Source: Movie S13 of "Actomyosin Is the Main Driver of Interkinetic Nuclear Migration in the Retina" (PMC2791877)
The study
The authors use live confocal imaging of the zebrafish embryonic retina to study how nuclei of neuroepithelial progenitor cells move along the apicobasal axis between divisions (interkinetic nuclear migration), and test the roles of the microtubule and actomyosin cytoskeletons. These cells are elongated and span the epithelium from an apical surface to a basal lamina.

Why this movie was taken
It is part of the basic description of the actin network in untreated (control) embryos. Cells express GFP-UtrCH, the calponin homology domain of Utrophin fused to GFP, which labels filamentous actin without the background of unpolymerised actin. It is shown in greyscale as a single panel; no nuclear marker is mentioned for this movie. The embryo is 32 hours postfertilization. Frames are 2 min apart for 5 h (151 frames), with a red clock at top right (h:min:s). No scale bar is visible, and the apical and basal sides are not labelled in the frames.

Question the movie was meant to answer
Where is filamentous actin in retinal neuroepithelial cells, and does its distribution change over time as cells go through the cell cycle?

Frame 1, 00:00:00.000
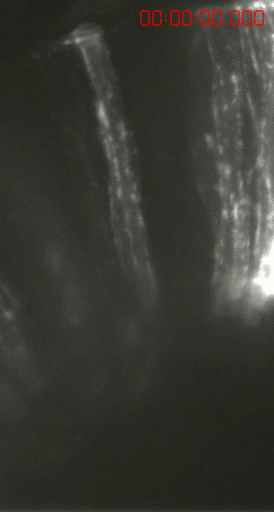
Retinal progenitors at 32 hpf form a pseudostratified neuroepithelium, in which each thin cell reaches from the apical surface, where junctions bind it to its neighbours, to the basal lamina. In such epithelia, nuclei are known to wander between divisions and move to the apical surface for mitosis, where the cell rounds up. Actomyosin contraction and microtubule motors are both candidates for driving this movement, so the movie asks whether F-actin is stationed, or reorganised, where it could push or pull a nucleus. GFP-UtrCH binds filaments, so its brightness reports F-actin, scaled by how much probe each cell makes.

Expression is mosaic, and the dark gap between the labelled cells is presumably filled by unlabelled neighbours. One slender cell, or a few tightly packed sister cells, stands almost alone. F-actin forms a sharp bar across its upper end, which I take to be the apical junctional belt, and lines its sides as a patchy cortex of streaks and spots. The neighbouring labelled group shows the same cortical pattern, with intense signal near its lower, probably basal, end, though high expression could contribute. The isolated column fades downward, perhaps because it leaves the focal plane. No labelled cell is clearly rounded for mitosis, so the column looks to be in interphase, but without a nuclear marker its stage and nuclear position remain uncertain.

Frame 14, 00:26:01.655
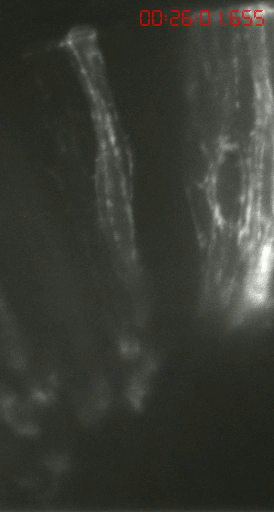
A rounded cell body, probably around a nucleus, seems to be accommodated among the neighbouring progenitors. Their F-actin bends around an oval, probe-poor space midway along the apicobasal axis. The outline comes and goes: a first, larger oval with an apical cap is clear at 14 min and mostly lost by 18 min, and a smaller one closes at 22 min and is again almost complete at 26 min. Cortex that assembles and disperses within minutes, or a body drifting through focus, would both fit. Between 22 and 26 min the oval shifts only slightly basally, by much less than its own length, so I would not call this nuclear migration. It could be a labelled cell swelling around its nucleus or an unlabelled neighbour wedged between labelled cells. A short side spur beside it comes and goes, suggesting that the lateral cortex sends out actin-rich protrusions.

The isolated column keeps its apical F-actin bar while its lateral streaks change repeatedly, suggesting a stable junctional belt above a dynamic cortex. Its middle is slightly wider, perhaps around a nucleus. Patches emerging below the faded shaft are probably basal endfeet, supporting the idea that the column had left focus rather than ended there.

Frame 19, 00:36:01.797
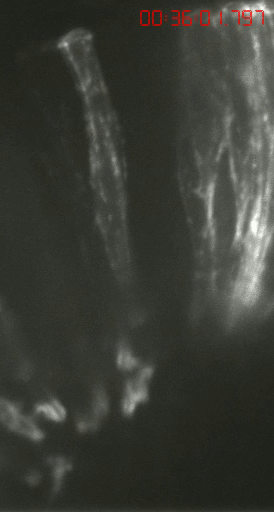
The neighbouring progenitors have re-shaped around the probe-poor space, which is narrowing and lengthening along the apicobasal axis rather than travelling along it. Within about 2 min its side nearer the isolated column straightens. By 36 min the two F-actin edges meet at a pointed upper end and run nearly parallel below, without a clear lower cap. The enclosure seen at 26 min was therefore transient and does not indicate mitotic rounding. A nucleus or unlabelled neighbour could be squeezed lengthwise, but a changing optical section could produce the same outline. A cortical patch on the opposite edge brightens around 30–34 min and then spreads out, perhaps local actin assembly or contraction. The side spur, which I described as coming and going, now persists while changing shape.

The isolated column retains its apical F-actin bar as its lateral streaks rearrange. Several basal patches sharpen together, so improved focus explains this better than synchronous actin assembly; their lobed outlines fit F-actin-rich endfeet.

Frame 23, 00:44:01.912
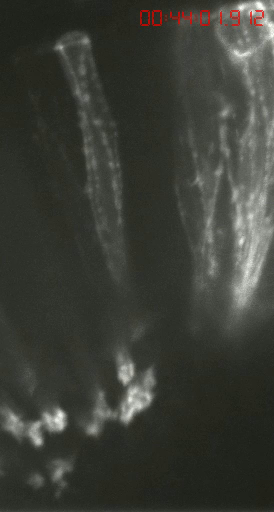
A progenitor in the neighbouring group now appears rounded at the apical surface, very probably for mitosis. By 44 min F-actin forms a nearly complete cortical ring there, thickest on its basal side, with scattered spots inside. In animal cells generally, a contractile actomyosin cortex drives this rounding. It supports my reading of the upper end as apical. At 42 min only a much smaller actin-rimmed body lay just beneath that surface, perhaps a bleb or the edge of the rounding cell. The jump within 2 min could be fast rounding or a cell entering the focal plane, so I cannot say how its nucleus arrived. No cleavage furrow is visible.

Bright patches along the probe-poor space peak around 38–40 min and disperse, again suggesting brief local actin assembly or contraction. The endfeet now reshape independently: one folded foot becomes compact, while another links to its neighbour by a thin bridge. This fits active basal protrusion better than focus alone. The isolated column still appears to be in interphase.

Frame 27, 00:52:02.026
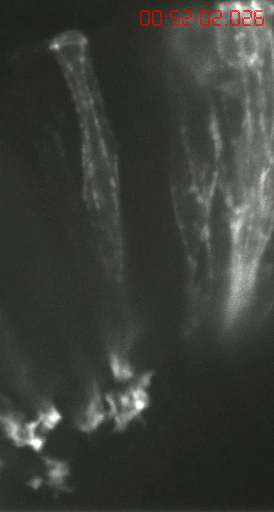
The apical cell I read as mitotic is losing its smooth, rounded F-actin cortex and may be dividing. The ring is still clear at 46 min, with a small actin-rimmed vesicle-like body, perhaps a bleb, against its basal side. It dims and becomes irregular by 50 min. By 52 min internal F-actin spots line up with a second, smaller curved outline inside one half of the patchy cell, beneath a bright apical edge. This could be the first sign of two daughters. No furrow was caught, and a section nearer the cell's surface could also look patchy, so division is likely rather than shown.

At the basal side, the endfeet keep exchanging contacts. The thin bridge I noted at 44 min is gone by about 50 min, while two other feet join. The largest foot extends a slender process, then opens into a lace of strands and gaps. Such changes over minutes suggest rapid actin turnover as feet probe the basal lamina.

The lateral spur briefly strengthens into a cross-link at 46 min. The isolated column's apical bar persists while its lateral spots align into longer streaks.

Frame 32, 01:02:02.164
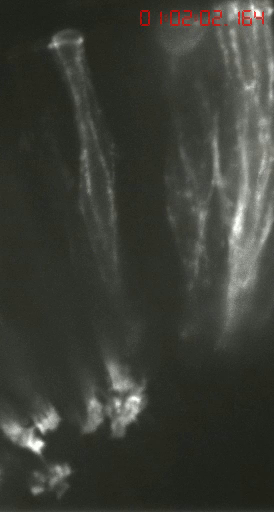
The apical progenitor I read as mitotic has probably divided and its daughters are returning to interphase shape. By 54 min two U-shaped F-actin outlines lie side by side where the round cell had been, one strongly and one weakly lined, each reaching the bright apical edge. The brighter one is tipped basally by an F-actin node, which moves basally through 58 min as the outlines narrow. By 62 min several parallel lateral cortices run down from the apical edge, two of them meeting at that node. The furrow itself was not caught, and neighbours entering focus could contribute.

Beside this group, a faint, smooth, rounded body sharpens at the apical surface by 62 min. It may be another rounding cell, weakly labelled or partly out of focus.

The lateral cross-link returns at 58–60 min, joining a brightened stretch of neighbouring cortex, then weakens. The isolated column bulges sideways at mid-height around 56–60 min and slims again beneath a steady apical bar, without clear nuclear travel.

Basally, the largest endfoot retracts its slender process and meets the foot above it, while another extends a thin process toward a lower foot.

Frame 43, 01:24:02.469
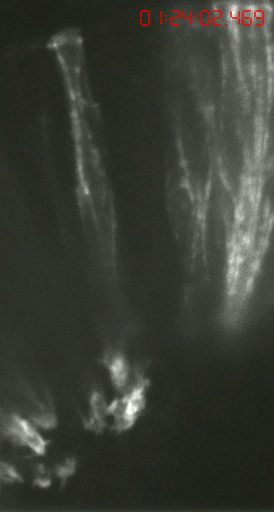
The faint apical body beside the group probably is a second mitotic cell, and it leaves its rounded shape quickly. At 01:04 F-actin brightens strongly at its basal pole, while its outline is still round. This patch fades by 01:06, and at 01:08 the basal outline is a sharp V, as if the cell were tapering and re-elongating. By 01:10 only hazy, elongated cell sides remain. Basal F-actin was also thickest in the mitotic cell at 44 min, so the patch could belong to mitotic rounding or to a cleavage furrow seen edge-on. I see no furrow or pair of daughters, and a changing focus could add to the loss of the outline.

The basal endfeet remain the most restless part of these cells. The largest foot fills in its lacy gaps by about 01:10, briefly sends up a thin spike, then stretches into a slanted lobe, while the foot above it pulls clear and becomes compact. Its lateral neighbour repeatedly touches it through thin arms, and a lower foot divides into two patches by 01:24. Probably local actin assembly and retraction remodel each foot separately.

The lateral cross-link forms a bright Y at 01:06, then thins but persists, so it may be a lasting cell edge rather than a transient protrusion. In the isolated column, cortical F-actin becomes stronger along one side, without rounding or loss of the apical bar.

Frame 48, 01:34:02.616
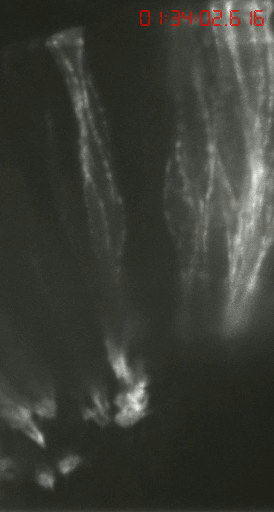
The progenitors keep remodelling their lateral and basal F-actin while remaining elongated, with no clear mitotic rounding. In the isolated column, actin concentrated along one side at 01:24 is replaced from 01:26 by several beaded strands. By 01:34 these converge into a narrow neck below the steady apical bar, then diverge around a wider, probe-poor region further basally. That widening may house a nucleus, or the strands may be the borders of tightly packed sister cells; I see no actin cap building up on either side of it.

At the edge of the neighbouring group, a thin bowed cortex sharpens by 01:30–01:34, outlining a spindle-shaped body that could likewise contain a nucleus or be coming into focus. The Y-shaped link persists and joins a long apical strand, strengthening its reading as a cell edge.

Basally, one blunt endfoot tapers into a point by 01:30, while the largest becomes more compact and has separated from its lateral neighbour by 01:34. These differing changes again suggest local actin turnover in each foot.

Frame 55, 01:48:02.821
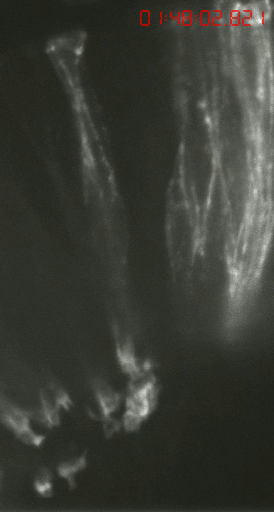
The basal endfeet again change most, each on its own schedule, while the cells above stay elongated and in apparent interphase. One blunt foot unfolds from about 01:40 into a forked, zigzag lobe, as its pointed neighbour keeps an F-actin-rich tip until 01:44 and then turns blunt and hooked. The foot beside the largest one touches it through a thin arm at 01:36, loses contact by 01:40, and briefly curls into a loop at 01:44. Such probing resembles lamellipodia, so branched actin assembly is a reasonable guess, untested here.

In the isolated column, the strands around the wider region fade to haze, leaving beaded F-actin mainly in the apical neck. Focus drift could explain this, and no basal actin cap replaces them. The apical bar now shows brighter corners, consistent with junctions at the cell's edges.

The spindle-shaped body nearby keeps its position; a short cross-strand inside it lasts from 01:36 to 01:46, then gives way to lengthwise strands. The neighbouring group's apical edge brightens by 01:46–01:48, without a clear rounded cell.

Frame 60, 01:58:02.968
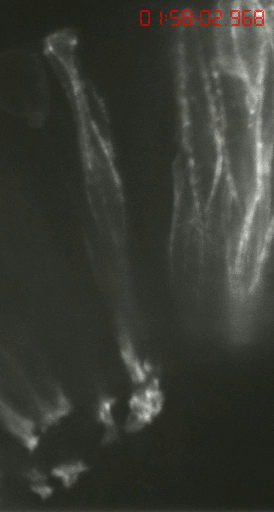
A progenitor in the neighbouring group is gathering its body near the apical surface, probably on its way to mitosis. From 01:50 to 01:54 a teardrop-shaped, probe-poor body lies there, its sides converging basally on an F-actin node that flares at 01:50. The node sits behind the body and lies closer to it by 01:54, then dims by 01:58. Local contraction in the basal process could help draw the body apically, but converging cortices also look bright, and nothing here reports force or the nucleus. A second, weaker body bulges beside it by 01:58.

Weakly labelled cells may be starting to round up beside the isolated column: a faint, smooth outline, hinted at by 01:54–01:56, is clear near the apical surface at 01:58. Its size and position would suit a mitotic cell, but it could equally have come into focus, and it shows no furrow.

Elsewhere in the group, beaded lateral cortices frame a long, probe-poor space that tapers to a basal point by 01:54. Its tip gains no lasting actin cap.

The column's strands return around its wider region, so their earlier fading was probably focus drift. Basally, the largest foot sprouts short spikes around 01:54–01:56, then becomes more compact, while its neighbour narrows and the zigzag foot fills into a wedge.

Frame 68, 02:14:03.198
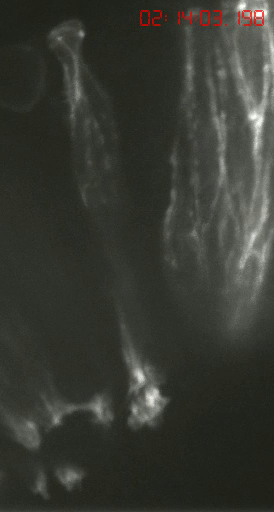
The apical progenitor of the neighbouring group that was teardrop-shaped at 01:54 rounds up, almost certainly for mitosis, and then begins to re-elongate. By 02:02 it has a complete, smooth F-actin ring, thickest on its basal side. At 02:04 a bright node marks its basal pole above a strongly labelled process. By 02:06 the ring is broken and the interior falls into a hazier and a darker part, perhaps overlapping daughters. By 02:08 the outline is a V whose tip moves basally until 02:12, then slows as F-actin concentrates there, while the apical edge above it is very bright at 02:08–02:10. This resembles the round-to-U sequence at 44–58 min, but again I see no furrow. The bright tip could be actin contracting behind the body or simply converging cortices.

The faint cell beside the isolated column stays rounded through 02:14, which strengthens the case for mitosis. The column puts out a brief shoulder spur at 02:02–02:06, and its wider region now tapers nearer the apical end, perhaps with a shifting nucleus or focus.

Basally, the largest foot's lateral neighbour reaches out by 02:12 and bridges to another foot by 02:14.

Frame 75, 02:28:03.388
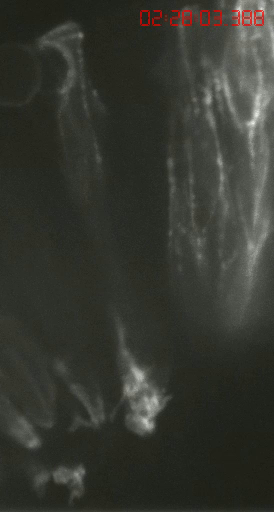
The isolated column is being indented near its apical end, probably by a neighbour bulging against it. A thin, faint F-actin line already joins the faint rounded cell to the column at 02:20. At 02:22 an oval, probe-poor space appears in the column's neck, and by 02:24 it opens toward that cell. By 02:28 the column's F-actin lines the hollow as a continuous arc, while its apical bar stretches toward the faint cell, suggesting that the junctions stay attached as the cell deforms. The faint line closes the hollow basally, so a weakly labelled body probably fills it, perhaps a second rounding cell or part of the first. The faint cell itself stays round and about the same size, without a furrow. A shift in focal plane could contribute, and no nuclear marker tests these readings.

In the neighbouring group, the V's F-actin-rich tip moves further basally until 02:20, then reverses. By 02:26 it has moved apically and blunted into a U, losing much of its actin concentration. This weakens my re-elongation reading: the cell could be rounding again, or another cell may be in view.

Basally, the 02:14 bridge breaks by 02:16. The released foot brightens at 02:18–02:20, then unfolds into a slanted lobe, as the largest foot keeps a thin arm toward it.

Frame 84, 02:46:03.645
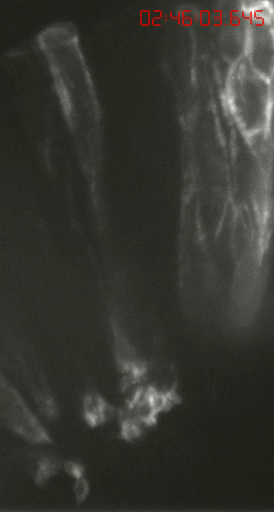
A cell in the neighbouring group very probably divides at the apical surface. A rounded cell there is separated by 02:36 from an oval, F-actin-lined cell further basally, and the cortex between them is thick and bright until 02:40. By 02:40 an edge running apicobasally splits the rounded cell, and at 02:42–02:46 two compartments lie side by side in the plane of the epithelium, the edge between them reaching the apical surface. I did not catch a furrow, so neighbours entering focus are not excluded. The oval cell, which grew from the U-shaped outline of 02:28, strengthens its cortex along its sides as well as basally, so no exclusively basal actin cap stands out.

The isolated column straightens by 02:32–02:34 as its hollow disappears, and F-actin gathers along one side. By 02:42 its broad upper part ends in a point, marked by an F-actin spot brighter than any other part of that cell. The spot is weak at 02:40, becomes a streak at 02:44 and has mostly faded by 02:46. It could be a brief contraction or assembly where the body narrows to its basal process, or that taper crossing the focal plane.

The faint rounded cell loses its outline by 02:36–02:40, leaving a thin apical edge. Thin strands then appear further basally beside the column, perhaps its re-elongating sides. Basally, the slanted foot contracts into a compact lobe by 02:40, while the largest foot opens into lace again.

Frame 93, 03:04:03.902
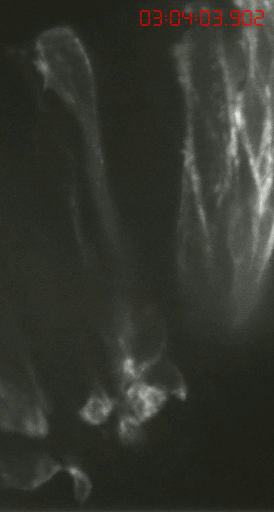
The isolated column is swelling near its apical surface, as a progenitor might when its nucleus arrives before mitosis. Its broad part already tapers at 02:50 and is a club on a slender shaft by 02:56–03:04. The flat apical bar thins into a dome, and F-actin gathers on one shoulder from 03:00, forming a short spike by 03:04. Short-lived streaks appear along the lower shaft, as at 02:52 and 02:58, but most of the shaft stays dimmer than the cortex around the swelling. So no strong, steady actin cap forms beneath the body in this interval, although without a nuclear marker a pushing role cannot be excluded. A separate thin thread runs alongside the shaft from about 02:50, probably the process of another, weakly labelled cell.

In the neighbouring group, the bright edge between the two apical compartments lengthens through 02:56, as expected if daughters re-elongate side by side. Below them, the oval cell probably re-elongates too. Its rounded basal cortex moves basally by 02:52, sharpens to a V by 02:56–02:58 and extends further by 03:04. Strong F-actin persists on its side and at the converging tip, but a changing optical section could contribute.

Basally, the largest foot fills into a wedge by 02:56 as thin, actin-lined arcs spread beside it. A lower foot broadens and bridges to its neighbour by 03:04.

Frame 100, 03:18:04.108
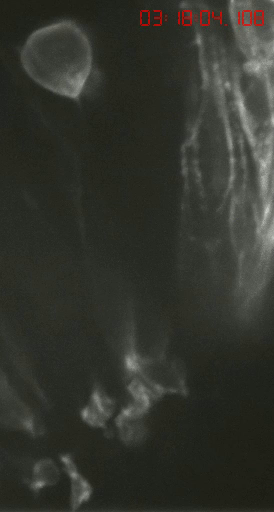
The isolated column rounds up at the apical surface, almost certainly entering mitosis. It now looks like one cell, which weakens my suggestion of packed sister cells. As its swollen apical part narrows onto the shaft at 03:08, F-actin along that basal shaft rises to the brightness of the cortex around the body. The bright tail then shortens: by 03:12 it is a stub, and by 03:18 it is drawn into the body. The F-actin-rich rear therefore follows the body apically and ends as a corner twice as bright as the rest of the cortex at 03:16–03:18. This would suit a contraction that gathers in the basal process, but a thinning process also packs more cortex into the same line, and myosin is not labelled. The bulk of the body was already apical, so it is not evidence for an initial push on the nucleus. The shoulder spike is gone and the cortex is smooth and continuous. Human forebrain neuroepithelial cells retract the basal process at mitosis, whereas radial glia keep it (PMC5290330); here only a nub stays in view. The faint thread below was there before rounding and is probably another cell's.

In the neighbouring group, the outer cell's apical part narrows and its shoulder moves basally from 03:12, perhaps because a neighbour presses in. Patchy lateral F-actin peaks around 03:08–03:10, then thins into fine strands. An apical cell there becomes rounded by 03:18, with strong basal actin.

The lower endfeet lose their bridge by 03:08.

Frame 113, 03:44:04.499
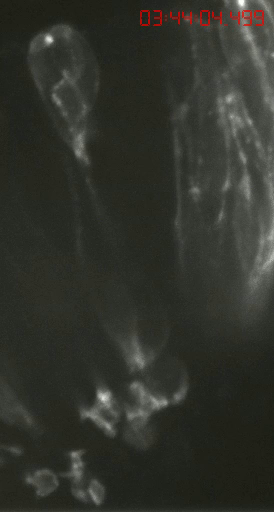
The isolated progenitor divides, confirming the mitosis I inferred at 03:18. At 03:20 the cleavage furrow indents both sides but is deeper and far brighter with F-actin basally, just where actin had gathered at the corner. By 03:22 it separates two round daughters side by side in the plane of the epithelium, and from 03:24 the brightest F-actin is a spot at the apical end of their border. The contractile ring thus appears to close from basal to apical; the spot is probably its remnant or a new junction.

A cell at the apical surface of the neighbouring group very probably divides at the same time. It carries a strong basal F-actin patch at 03:20–03:22, and from 03:24–03:26 two compartments share a border topped by an intense apical spot. That border then lengthens basally to 03:44.

The isolated daughters re-elongate far more slowly than they cleaved. One basal process sprouts at the furrow's basal end by 03:24 and lengthens to 03:38, and the pair becomes a tapered club by 03:44. The fainter line beside it is the older thread, which swells into a small ring at 03:28–03:30, so I see only one clear new process. F-actin gathers at the basal taper and around a small diamond where the borders may overlap, while the apical spot persists. This actin could help shape or extend the process; it is no proof of nuclear pushing.

The outer cell's probe-poor space largely stays put while its lateral strands rearrange. Basally, one lower foot splits into lobes by 03:44.

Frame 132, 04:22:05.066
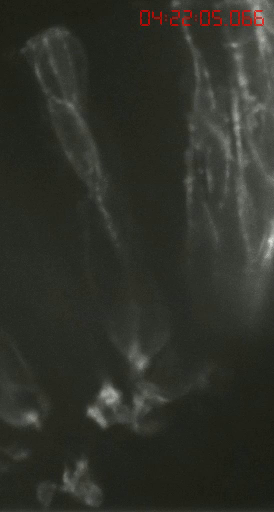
The two daughters of the isolated progenitor return to interphase shape, apparently out of step. The intense apical F-actin spot stays strong until 03:52, breaks into small streaks at 03:54 and is lost by about 04:00. Meanwhile an oblique border appears between a broad apical compartment and a spindle-shaped one further basally. Probably one daughter's nucleus now sits deeper while its sister's stays apical, stacking them as in a pseudostratified epithelium. The spindle's basal taper lengthens until about 04:04, then changes little. The actin gathered there at 03:44 spreads into beaded streaks along one basal process; the faint older thread still runs beside it, so a second daughter's process is not resolved. The border carries F-actin, but no strong cap that would suggest pushing from behind. The apical edge flattens again, with a short spike at one corner by 04:16–04:22, probably a rebuilt junctional belt.

In the neighbouring group, bright lateral streaks assemble by 04:04–04:16, then thin as the outer cell narrows.

Basally, the largest foot touches its neighbour around 03:50–04:04, and that neighbour spreads a faint fan that shrinks by 04:22.

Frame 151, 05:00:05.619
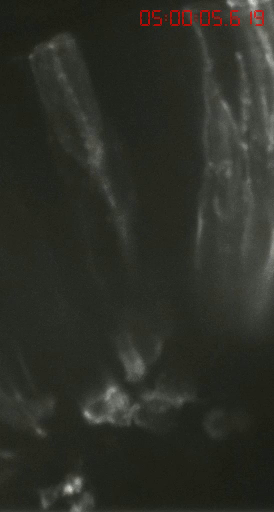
The two daughters seem to be settling side by side as elongated interphase cells. The oblique border between them steepens by 04:34–04:40 and by 04:48–05:00 runs lengthwise from a bright spot on the flattened apical edge, probably a shared junction, to the basal taper. The stacking I described at 04:22 was therefore temporary: the apical daughter's nucleus may have moved basally, or the pair may have rotated. F-actin stays beaded along the border and one basal process, with no strong cap to suggest pushing.

In the neighbouring group, an F-actin arch crosses the outer cell from 04:26, comes and goes, thickens at 04:44–04:48 and then flattens into a ragged band. It could mark a cell boundary or cortex against a nucleus. Bright lateral rods form and fade beside it.

Basally, a small actin-rimmed round body, perhaps a bleb, appears beyond the tip of one foot at 04:24. It condenses into a bright F-actin crescent by 04:30, and at 04:32–04:34 a new rounded lobe forms further basally and persists faintly. This resembles a bleb that is pushed out and re-formed, though it could be a cell fragment or another cell. The largest foot opens into a ring by 04:54, while the lowest feet condense into compact spots.

Over five hours, F-actin lines the whole cortex, most reorganised at mitosis and most restless in the endfeet.

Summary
Retinal progenitors span a pseudostratified epithelium while F-actin reshapes the cell between its two ends. GFP-UtrCH marks a steady apical bar, probably the junctional belt, a patchy lateral cortex whose streaks rearrange within minutes, and lobed basal endfeet that extend, fold and exchange contacts. For more than two and a half hours the isolated cell keeps its slender interphase form. It tapers from 02:42–02:50, swells apically, and by 03:18 has drawn its visible, F-actin-rich tail into a rounded body with a smooth cortex. Its furrow is brightest basally at 03:20 and separates two daughters side by side by 03:22; an intense apical spot sits on their border from 03:24 and is lost by about 04:00. The daughters re-elongate slowly, stack temporarily around 04:22, and lie side by side by 05:00, their border rich in beaded F-actin. In the neighbouring group, cells round and lengthen at about 00:44–00:58 and 02:02–02:14. Pairs of probable daughters appear there at 00:54, 02:40–02:46 and 03:24–03:26.

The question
The movie answers this partly. F-actin lines the whole cortex, with enrichment at the apical edge and in the endfeet, as at 00:52 and 01:58. Its distribution changes with the cell cycle: streaky in interphase, smooth around the rounded cell (03:18), at the furrow from basal to apical (03:20–03:24), then beaded along the daughters' border and basal process (05:00). No strong, steady cap lies beneath the isolated cell during its apical swelling (02:50–03:06), although a spot flashes at its basal taper at 02:42. From 03:08 its basal shaft brightens and follows the body apically as it retracts, and in the neighbouring group an F-actin node lies behind a teardrop-shaped body at 01:50–01:54 before it rounds. This fits contraction behind the cell body, but thinning processes and converging cortices also look bright. Without a nuclear or myosin marker, and with shifting focus, the movie cannot show whether actin moves nuclei.

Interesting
1. The furrow seems to close from basal to apical, starting where F-actin had gathered in the retracting basal corner (03:16–03:24). Actin collected from the basal process could feed the contractile ring. My confidence is high for the order in this one cell, supported by a basal patch and then an apical spot in a group cell at 03:20–03:26, and low for the cause. Photoactivating actin in the basal process before division would test it.

2. The endfeet remodel independently throughout, making and breaking bridges (00:44–00:52, 02:14–02:16). They may be probing the basal lamina or neighbouring feet. I am confident of the remodelling, but not of its function. Labelling the lamina and membranes, and locally inhibiting Arp2/3, would test this.

3. The daughters stack and then realign (03:56–05:00), although they began side by side. Their nuclei may leave the apical surface at different times, or the pair may rotate. My confidence is moderate for the changed border and low for the cause. Volumetric imaging with nuclear and membrane markers would separate these.

